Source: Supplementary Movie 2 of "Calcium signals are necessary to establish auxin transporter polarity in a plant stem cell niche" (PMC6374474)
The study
The authors image living Arabidopsis inflorescence shoot apical meristems (SAMs), the stem cell tissue at the shoot tip that produces flower primordia. They use fluorescent reporters, calcium blockers and mechanical perturbation to study cytoplasmic calcium, the auxin exporter PIN1 and microtubules.

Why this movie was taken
It is part of the description of calcium in SAMs that are not deliberately stimulated; no inhibitor is mentioned. It is a 2D confocal time lapse in one panel. Calcium signal is colour-coded; no colour key is given. The sensor is not named for this movie but is probably R-GECO1, a red sensor that is brighter when cytoplasmic calcium rises. Green marks plasma membrane, probably the 29-1-GFP marker. The SAM is probably dissected from the plant, but this is not stated. The printed clock (h:min:s) runs from 00:00:00 to 05:08:10. The interval between frames is not stated for this movie. A scale bar is drawn, but its length is not given.

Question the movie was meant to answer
Over several hours without deliberate stimulation, does calcium signal change in the SAM and primordia, and if so, when and where do any changes begin?

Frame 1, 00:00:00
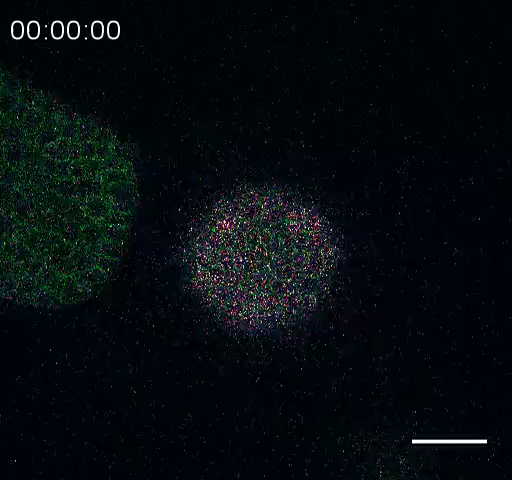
The shoot apical meristem is a dome of small, dividing stem-cell descendants that buds off flower primordia from its flanks. Its cells pump auxin through PIN1, and where PIN1 proteins in neighbouring cells point the same way, auxin piles up and a primordium starts. In other work, cytoplasmic calcium, kept low by pumps and raised by channels that open to stretch or other cues, links mechanical signals to PIN1 placement. A sensor, probably R-GECO1, reports that calcium here, while a membrane marker outlines the cells. The experiment asks whether a meristem left alone for five hours produces calcium changes, and where they start.

At the outset the round central dome, probably the meristem tip cut by a shallow optical section, carries grainy calcium signal over its whole face, with a few stronger patches near its edge that could be single cells or noise. No wave front or coherent domain is visible. One frame cannot tell rest from calcium raised evenly across the dome, so this is not a safe baseline. The larger organ beside it, probably an older flower bud, shows mainly membrane marker and little calcium signal, so its cells are either at low calcium or express the sensor poorly.

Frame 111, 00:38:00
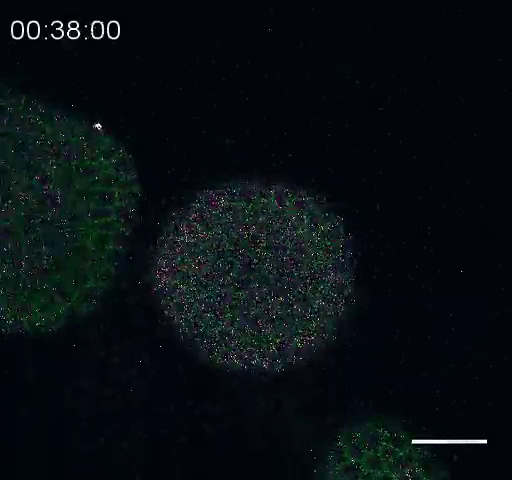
The meristem produces three dome-wide calcium rises about 12 minutes apart, each clearing within minutes. The first starts near 8 minutes as separate patches on several flanks, fills the dome by 9 minutes and fades by about 14. The second starts near 19 minutes on the flank facing the large bud; sensor signal reaches the opposite flank about a minute and a half later and has faded by 26. The third starts near 31 minutes in the interior and on the flank away from the large bud, and reaches the bud-facing flank about two minutes later, where it lingers to 36.

An ordered crossing in opposite directions fits cell-to-cell relay from changing start sites, followed by pumping, better than one fixed pacemaker. The large bud shows no matching rise, so a global imaging change is unlikely.

The dome's profile widens by roughly a third, and a third organ, probably another flower bud, comes into view. Meristem cells typically take about a day to divide, so growth within the plane cannot explain this; more likely the tissue has risen, perhaps through stem elongation or drift, so the section cuts lower and samples different cells.

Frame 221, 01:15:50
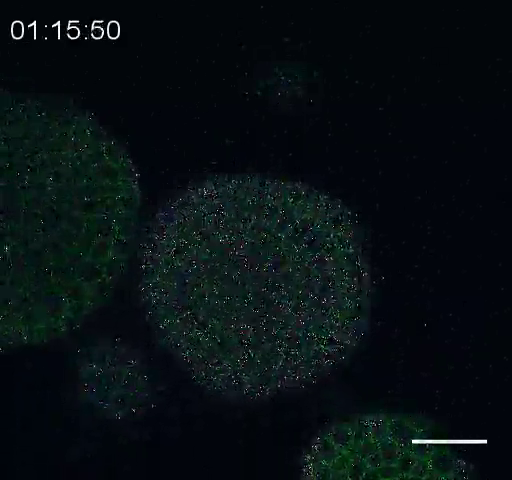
The meristem raises calcium once more across the whole dome, about 20 minutes after the previous rise, and this time its start and direction can be followed. A few cells on the flank facing the large bud fire alone near 40 minutes, and the dome is then quiet to 49. At about 50 minutes the sensor brightens on the flank away from the large bud; raised calcium moves through the centre and reaches the bud-facing flank by about 52 minutes, so the front crosses the dome in little more than two minutes. At 53 minutes most of the dome is raised, late patches linger near the bud-facing flank and rim to about 56, and the tissue is near rest by 63 minutes, where it stays. The large bud shows no matching rise, so a global change in illumination is unlikely.

This order fits each active cell triggering channel opening in its neighbours, with pumps restoring rest behind. What triggered the first cells is not reported.

Two small organs, probably young primordia, appear beside the dome, and a few cells in one fire alone. Primordia take many hours to bulge, so the section has probably reached their existing tips, supporting the view that the tissue is rising.

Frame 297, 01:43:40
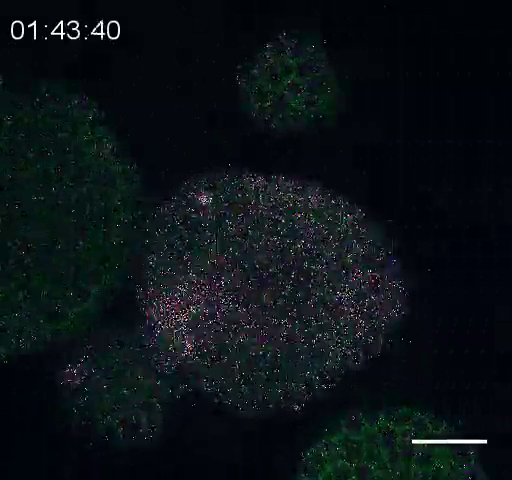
The meristem raises calcium twice more, and both rises appear near the centre of the dome and expand outward. In the first, sensor signal appears centrally at about 77 minutes and reaches the rim on all sides about a minute later; the centre then dims, leaving a ring at 79 to 80 minutes that fades to near rest by 84. The neighbouring primordium brightens briefly near 81 minutes, after the dome. Small groups in both young organs also fire alone around 96 minutes.

The second starts near the centre at about 101 to 102 minutes, and two minutes later it is strongest in flank cells beside that primordium and on the opposite flank. The side facing the lower bud is not yet raised. The front therefore runs from the interior to the boundary.

Central starts fit relay outward with recovery behind, although a rise descending from the overlying summit would also meet this section first at its centre. Boundary cells respond most strongly; they carry highly anisotropic mechanical stress in other work (PMC4666715), so stretch-gated entry there is a plausible guess.

The dome's broadening opposite flank and the enlarging small organs fit continued rising through the section, plus possibly some growth.

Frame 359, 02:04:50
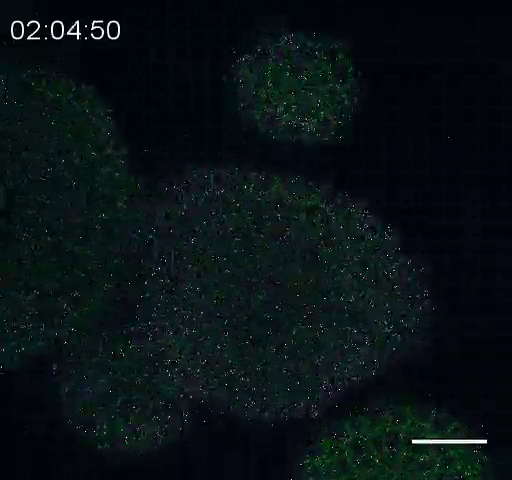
The meristem's calcium rise finishes its outward journey before the tissue returns to rest. From the centre and the primordium-side flank, raised calcium fills most of the dome by about 104 to 105 minutes and reaches the rim facing the lower bud last, where sensor signal is strongest at 106 to 107 minutes as the centre clears. By 110 minutes little remains. The late arrival on this side supports relay through the dome, with pumping behind the front.

Calcium activity then becomes small and local. Cells at the primordium's outer edge brighten near 110 and 117 minutes, a few at the dome's far tip at 113 and 121 minutes, a group on the rim facing the small separate organ near 121, and cells where the primordium meets the dome near 123. The small separate organ also has brief spots. Single groups therefore fire without recruiting the dome, perhaps because their neighbours are still recovering, and tissue is quiet again by 125 minutes.

The primordium now joins the dome without a clear gap, as expected if the section has descended below the crease between them.

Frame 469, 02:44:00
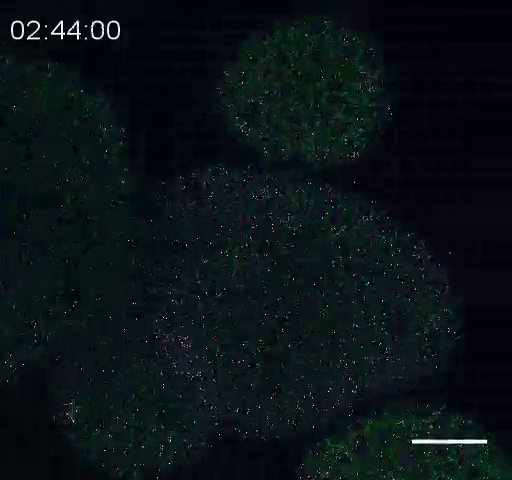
The meristem raises calcium twice more, and both rises start on the far side of the dome and travel to the crease with the adjoining primordium. The first begins near 128 minutes in cells on the flank away from the large bud, moves through the interior and is strongest along the crease at about 132 to 134 minutes; it is near rest by 138. The second begins near 147 minutes along the far flank, from the side of the small separate bud to the tip, sweeps inward, and reaches the crease about three to four minutes later, as the starting flank fades. Crease cells hold raised calcium to about 156 minutes, and the primordium itself stays comparatively dim.

Late arrival explains much of the crease's persistence, though slower clearance there, perhaps linked to folding stress, remains possible. The two rises peak about 16 minutes apart after a gap of about 29, so any recovery time is variable.

Smaller rises follow: a few cells at the dome's far tip near 158 minutes, then weak spots on the boundary flank and the primordium's outer edge now. Boundary cells can therefore also be active without a dome-wide event.

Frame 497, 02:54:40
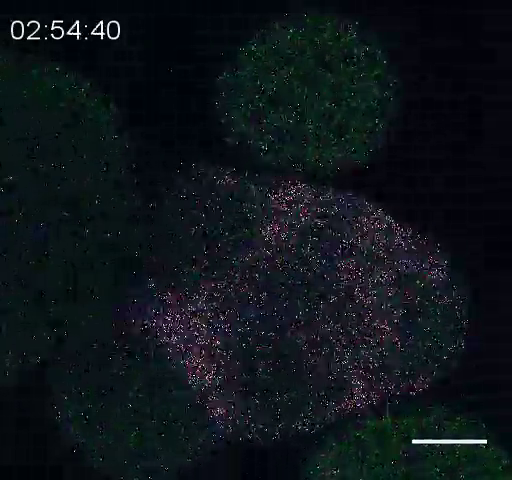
The meristem builds one of its strongest calcium rises so far, and the build-up shows several starting sites rather than one front. Small rises come first: cells at the dome's far tip brighten at about 165 to 166 minutes, along with a spot on the neighbouring small bud's edge, and both have faded by 169. Cells along the primordium boundary are weakly raised throughout. At about 172 minutes a patch appears on the inner side of the far flank; by 173 minutes the boundary, centre and this inner flank are active together, and two minutes later signal fills both flanks and an inner band, while the central patch has dispersed. Local relay between cells could then link the sites, though its path is unresolved.

The adjoining primordium stays dim, and the inner band skirts a similarly dim far end. That end may be another primordium, making the band its boundary. The build-up comes about 25 minutes after the last large rise began, close to several earlier gaps, as a recovery time would predict.

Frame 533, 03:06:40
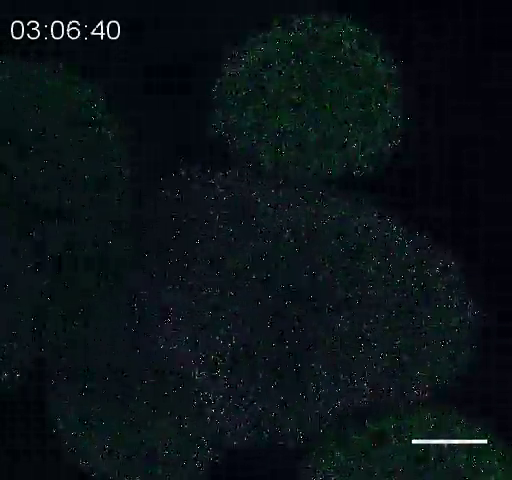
The meristem returns to low calcium, but its regions recover at different rates and the rise reaches its margins last. In under two minutes the inner band weakens and its signal shifts outward into the edge of the far end, while cells along the primordium boundary and the bud-facing rim stay raised. By 178 minutes these two regions are weaker, and by 180 the remaining signal lies along the boundary and in the corner between primordium and lower bud. That corner was relatively dim at the peak, so its cells respond late, as relay from active neighbours would predict, though independent firing is possible. Only a faint boundary trace remains at 182 minutes.

Boundary cells may keep channels open longer or clear calcium more slowly, although late recruitment could also delay their recovery.

The adjoining primordium responds only in small groups along its lower rim and outer edge between 177 and 180 minutes, late enough to be recruited from the corner, though they could fire alone. Spots also appear on the neighbouring small bud's edge near 177 and on its dome-facing edge near 178 and 185 minutes. The dome is near rest by 187 minutes.

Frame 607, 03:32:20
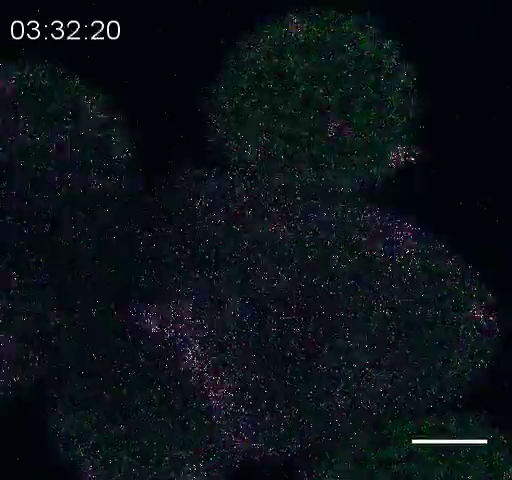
The meristem produces a weaker, regional calcium rise and then settles into repeated activity along the crease with the adjoining primordium. After a quieter spell at 191 minutes, sensor signal appears in interior patches near 194, extends to the flank beside the round bud by 195 to 198, and reaches the crease at about 197 to 198 minutes. The interior is back near rest by 203. The crease lags the interior by about three minutes, which favours relay over simultaneous firing, although the rise is faint. It peaks about 22 to 23 minutes after the last large one, so it fits the earlier spacing.

The crease stays raised to about 205 minutes, sinks by 208, then brightens again from about 210 and is extended along its length now, while most of the dome stays low. Crease cells may receive repeated stimulation, perhaps from folding stress, or clear calcium slowly.

Cells at the far tip also signal in most frames from 198 minutes. Dome flank and small-bud spots join them now, although some general brightening, which includes the large bud, may come from imaging or video encoding.

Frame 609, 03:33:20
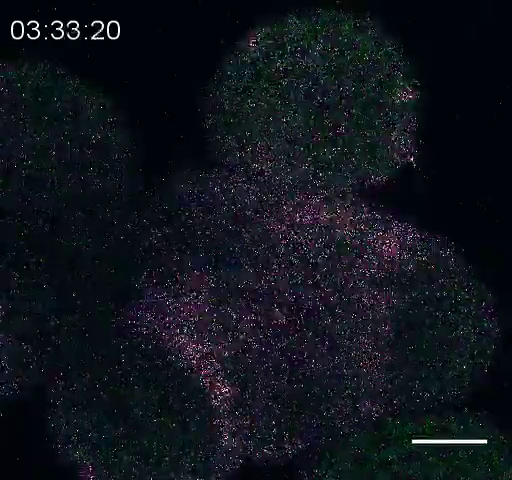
The meristem moves from local activity into another broad calcium rise within one minute. Sensor signal strengthens and widens along the crease with the adjoining primordium. It also appears across the dome's interior, as a band along the opposite flank facing the round bud, and more weakly along the edge of the suspected far-end primordium. The adjoining primordium and far end stay mostly dim, and the lower bud shows no matching rise, so a global imaging change is unlikely.

The crease and a spot on the opposite flank were already active a minute ago, so both could have seeded this rise, probably through relay between cells. The crease's long prior activity makes it a good candidate, but the interior and both flanks brighten within the same minute, so simultaneous local firing would look the same.

Boundaries are again favoured over organ interiors. Far-tip cells have dimmed as the dome brightens, so they follow their own timing. The round bud is joining too: besides small active groups on its outer edge, weak signal now spreads over its face, strongest next to the dome.

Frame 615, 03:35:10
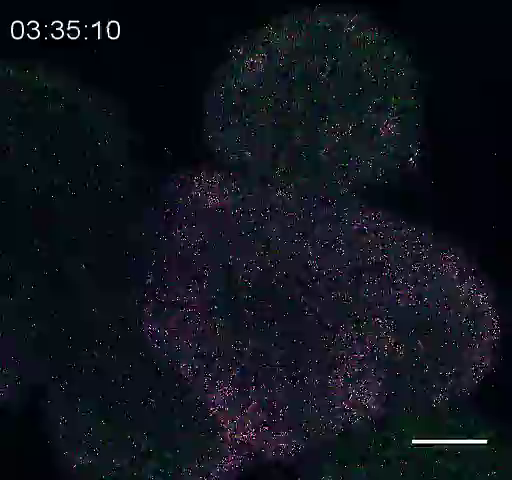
The meristem again shows raised calcium travelling through tissue, now beyond the dome itself. Along the crease, the active zone shifts over about two minutes from mid-crease to the mouth facing the lower bud, while cells behind it dim. A similar shift runs along the near edge of the far-end primordium toward that bud. Beside the round bud, one patch moves to the dome's corner near the large bud, while signal also extends from the opposite-flank spot into the far-end primordium, ending along its outer rim. That primordium stayed dim a minute or two ago, so it joins late rather than being excluded. The round bud brightens further, from its base and outer edge, peaks near 214 minutes and is already falling.

This ordered sequence favours relay, probably with each active cell triggering calcium entry or release in its neighbours, over simultaneous local firing. Several sites still appear to start separately. The dome's centre falls toward rest as its margins stay raised, consistent with recovery behind an outward-moving front, although a thinner signal everywhere now exaggerates that drop. The adjoining primordium stays mostly quiet, with weak signal at its outer edge.

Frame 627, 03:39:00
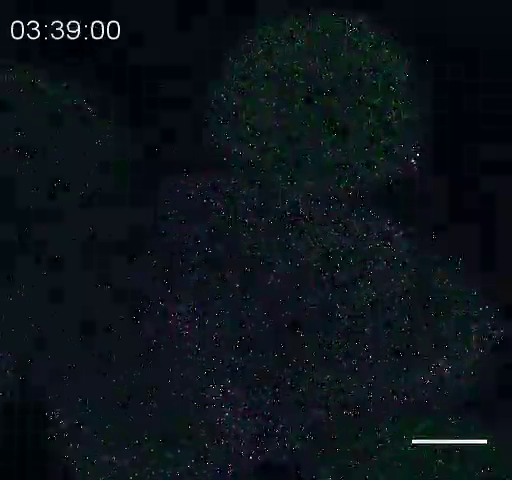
The meristem ends its broad calcium rise over about three minutes, but the last tissue reached keeps signalling as the rest recovers. In the far-end primordium, the raised zone seems to continue around the outer rim: about 40 seconds later it reaches the rim's base beside the lower bud, with small patches there for another half minute while the rim behind it dims. This supports relay between cells, followed by pumping calcium out of the cytoplasm, though the sensor signal is now weak and softened by video encoding.

The patches at the dome's corner and beside the round bud fade within the first minute. Cells at the crease mouth and on the flank facing the large bud hold raised calcium to about 217 minutes, leaving only traces now. Late arrival could explain the mouth's slow recovery as well as slower clearance could. The whole rise lasted roughly five to six minutes, and the strip along the crease, active before it, is now mostly quiet, perhaps because its cells are refractory.

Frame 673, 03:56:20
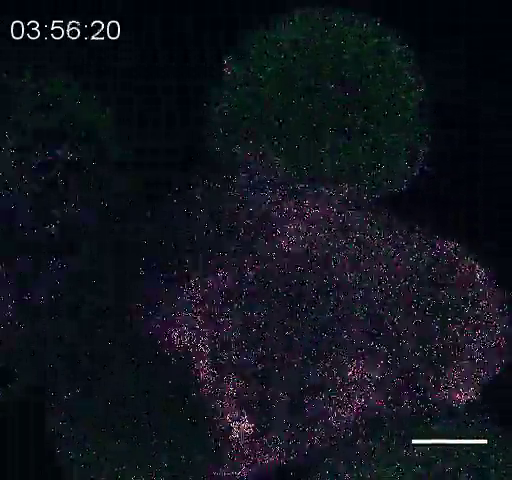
The meristem rests for about 13 minutes, then starts another broad calcium rise in its interior, between the dome's centre and the corner where round bud and far-end primordium meet it. Residual sensor signal at the crease mouth is nearly gone by 224 minutes. Isolated groups of cells still fire: one near the base of the far-end primordium and one on the adjoining primordium's outer edge at 224 minutes, then the latter edge again at 232. None recruits its neighbours.

The rise is under way at 234 minutes in that interior patch, spreads a minute later across the dome's far half and along the near edge of the far-end primordium, and reaches the crease at about 236 minutes, two minutes after its start, while the first patch dims. The far-end primordium's outer rim joins on the way, its interior filling late.

Calcium is now high along the crease, strongest at its mouth, and on the flank beside the round bud, while the adjoining primordium stays dim and the large bud has faint patches. The crease is therefore recruited rather than leading, as relay predicts, and its intensity probably reflects stronger excitability. The rise peaks about 22 minutes after the previous one.

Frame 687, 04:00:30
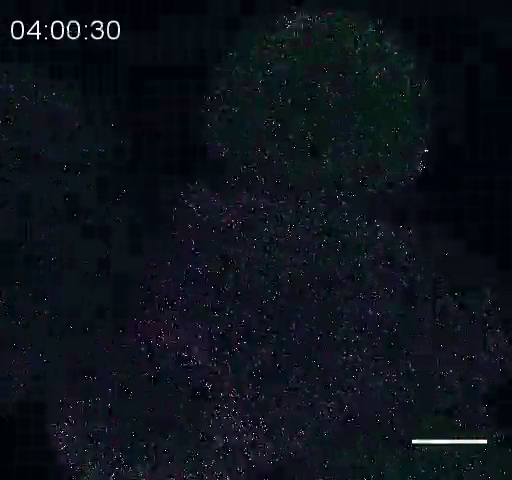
The meristem finishes this broad calcium rise in about four minutes, and calcium activity again shifts outward to late-joining tissue. Within 30 seconds the sensor signal strengthens at both ends of the crease and spreads from the far-end primordium's near edge along the margin facing the lower bud. The patch beside the round bud moves toward the corner near the large bud, while the far-end primordium's outer rim dims. Another half minute on, the crease mouth and the flank facing the large bud are still high.

By about 239 minutes those sites are weaker, and the adjoining primordium's lower rim and outer edge are strongly active, some two minutes after the crease. This organ therefore joins broad rises late, around its margin. Relay around the crease mouth is plausible, but its outer edge was already faintly active, so separate firing or a path below the section remains possible.

Calcium then falls nearly to rest, with traces along the crease and at that edge. Repeating the earlier order favours relay through tissue with lasting differences in excitability.

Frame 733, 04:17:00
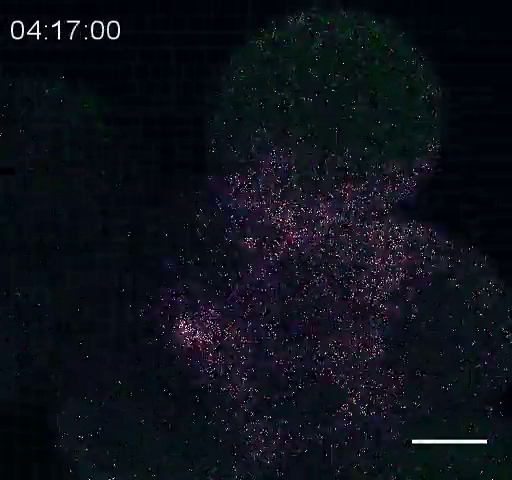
The meristem stays at low calcium until about 254 minutes, then starts another broad rise in the same place as the last. This again supports a recovery time for tissue-wide events, perhaps the time cells need to refill stores or reset channels.

Weak sensor signal persists at the crease mouth, and by 253 minutes it also marks cells where the round bud and far-end primordium meet the dome. At 255 minutes a patch running from that corner toward the dome's centre is raised; a minute later it is intense at the corner, and the crease end facing the large bud joins at about 256 to 257 minutes. The corner and neighbouring interior are therefore the likely source, while the mouth's weak signal did not spread first.

Calcium is now high beside the round bud, along the far-end primordium's near edge and at the crease end facing the large bud, with moderate signal in the dome's interior. The mouth is still weak, as expected if the front has not reached it.

Cells at the round bud's base now appear active too, suggesting that recruitment crosses its boundary. Both primordia stay mostly dim inside, as does the bud's own dome, so a global imaging change is unlikely.

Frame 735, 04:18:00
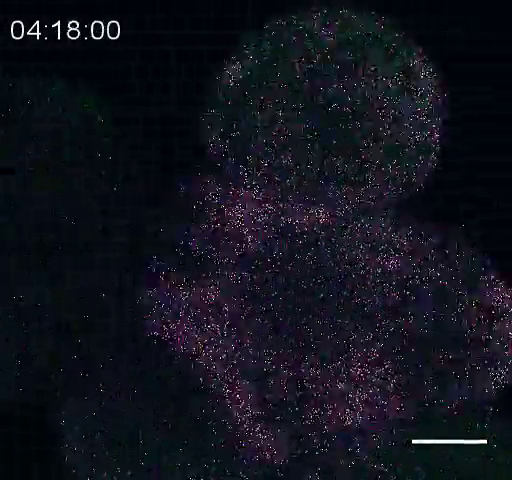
The broad calcium rise moves outward through the meristem within a minute and now takes in the round bud. The strong patch beside that bud shifts to the dome's corner near the large bud. Crease activity extends both outward onto the flank facing the large bud and along the crease to its mouth. Signal on the far-end primordium's near edge concentrates toward the lower bud, while this organ's outer rim brightens. As the dome's centre dims, this repeats the earlier order, as expected if excitation passes between cells and pumps restore rest behind it.

The round bud's own dome, which also responded during the 214-minute rise but hardly at 237, shows scattered sensor signal, strongest near its rims. Its base was active first, so relay across its boundary is plausible, though separate firing could look the same, and recruitment evidently does not happen every time. The large and lower buds and most of the adjoining primordium stay dim, arguing against a global imaging change.

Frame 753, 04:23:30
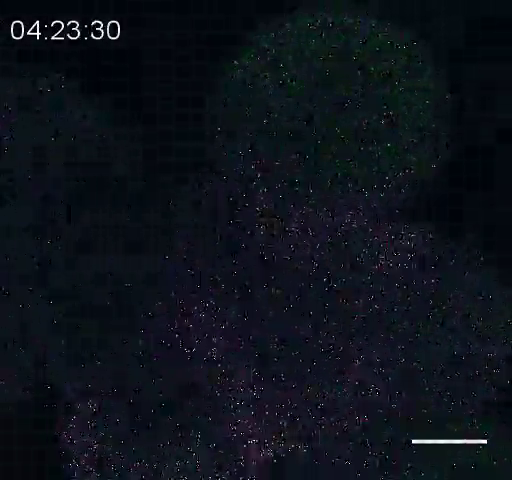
The meristem completes this broad calcium rise in the same order as the last, with the adjoining primordium again joining late. Within 40 seconds the crease signal concentrates into an intense patch near its mouth, which by 260 minutes lies closer to the lower bud while most of the dome fades. A minute later the primordium's outer edge and lower rim are strongly active, though its interior beside the crease stays dim. Recruitment around the mouth and along the rim is therefore the likely relay path, although the rim's outer edge showed a trace at 260 minutes and the steps between are unseen.

In the round bud, raised calcium shifts from one rim toward its tip and the opposite rim, then largely clears by 260 minutes. This supports spread through the bud itself. The large bud's rim brightens weakly at 261 minutes, but that may partly be video encoding.

Pumps probably restore rest: by 263 minutes only traces remain, at the crease, the primordium's edge and the flank beside the round bud.

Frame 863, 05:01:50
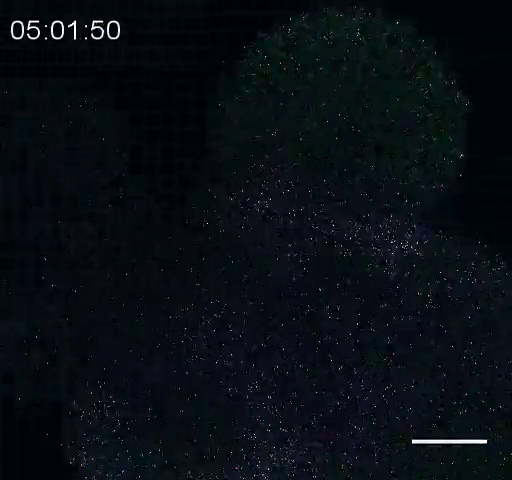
The meristem produces another broad calcium rise and recovers, again starting beside the round bud and ending around the adjoining primordium. Its cells are near rest at 269 and 276 minutes, apart from weak sensor signal at the crease mouth and the flank beside the round bud. From about 279 minutes that flank brightens; by 281 to 282 it is intense and the interior is active, and the crease follows at about 282 to 283 minutes, most strongly at its mouth. The far-end primordium's near edge and outer rim are also raised.

By 285 to 286 minutes the adjoining primordium's lower rim and outer edge are strongly active while its interior stays dim, some two minutes after the mouth. This is the third rise in a row to end there, which favours relay around the organ's margin. The round bud stays low, so its recruitment is not obligatory. The rise peaks about 27 minutes after the previous one, so recovery time varies.

By 291 minutes only weak patches remain, and by 296 the tissue is near rest, as expected if calcium is pumped out. Faint activity now beside the round bud and at the corner could be local firing or an early next rise.

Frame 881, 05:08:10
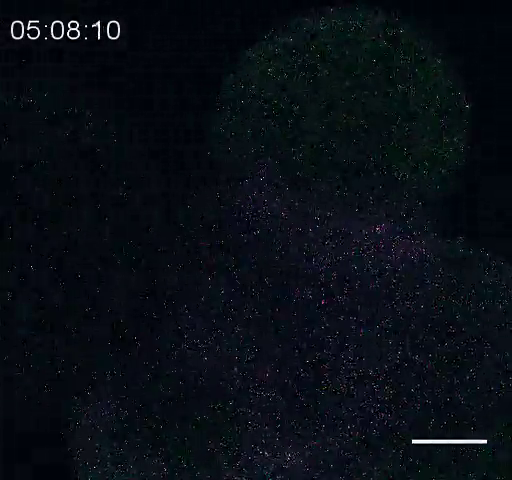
The meristem stays in a low, locally active state to the end of the recording. Weak sensor signal persists for six minutes in flank cells beside the bud that shows mainly membrane marker, and at the crease mouth across the dome, but recruits no broad domain. In the last two or three minutes the flank signal strengthens slightly while neighbouring buds do not change. The last broad rise also started on this flank, so both local firing and the first stage of another rise remain possible.

About 23 minutes have passed since the last broad peak. Earlier gaps ran from about 12 to 29 minutes, so the absence of a new rise here says little about the rhythm. Overall, the undisturbed meristem produces recurrent calcium rises that start at different places, usually spread across the dome in order as relay would predict, and linger at flanks and organ boundaries. Their trigger, and any effect on PIN1, cannot be read here.

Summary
The shoot meristem's cells keep cytoplasmic calcium low, but in this undisturbed tissue they repeatedly raise and clear it. Broad rises peak at about 9, 21, 33, 53, 79, 105, 134, 150, 175, 214, 237, 259 and 285 minutes, with a weaker regional one at 198. Gaps are about 12 minutes at first and then about 16 to 29. Most last several minutes, and the large bud shows little or no matching change.

Most rises cross the tissue in order. Early fronts traverse the dome in about two minutes; those at 134 and 150 minutes take three to four to reach the crease with the adjoining primordium. The centre then dims while margins stay raised. This fits relay between cells, followed by pumping. Smaller cell groups also fire alone, including in primordia. The tissue ends nearly quiet at 05:08:10. The optical section probably reached lower tissue over time, so early and late frames sample different cells.

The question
Calcium does change without deliberate stimulation. The first clear rise begins at about 8 minutes; signal in the opening frames is also raised, but it cannot be told whether that is an earlier rise fading.

The starting place changes. Rises begin in several flank patches (8 minutes), on the flank facing the large bud (19), in the interior and on the opposite flank (31), on the flank away from that bud (50), near the dome's centre (77 and 101), on the far flank (128 and 147), and at several sites together (172). Near 212 minutes the crease and an opposite-flank spot are active first. The rises near 234 and 255 minutes start in the interior and the corner beside the round bud, and the one near 280 on the neighbouring flank. The crease usually responds late and strongly rather than leading. Spread from cells above or below the section would be invisible and could mimic a central start. Dissection or imaging stress could contribute, so "spontaneous" is not proven.

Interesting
Rises keep recurring, but at variable intervals. Cells may need a minimum recovery time, and the short early gaps could reflect recent handling or different cells in the section. I am confident of recurrence: the paper's companion meristem movie shows rises every 21 to 27 minutes, and its lanthanum-treated one shows none in an hour. Continuous volumetric imaging, plus a local poke at varied delays after a rise, would test for refractoriness.

Start sites move between rises, so no single fixed pacemaker drives them, yet the last three start in much the same neighbourhood. I am fairly confident of this. Following the same meristems until new primordia emerge would show whether start sites predict organ positions.

Late in the 237-, 259- and 285-minute rises, the adjoining primordium's outer edge and lower rim activate about two minutes after the crease or its mouth, while its interior stays mostly dim. The round bud joins at 214 and 259 minutes but not at 285. Calcium may travel around organ margins by a preferred path. I am fairly confident of the order, less of relay. Fast 3D imaging with a laser cut across the crease mouth, or blocked plasmodesmata, could separate relay from independent firing.

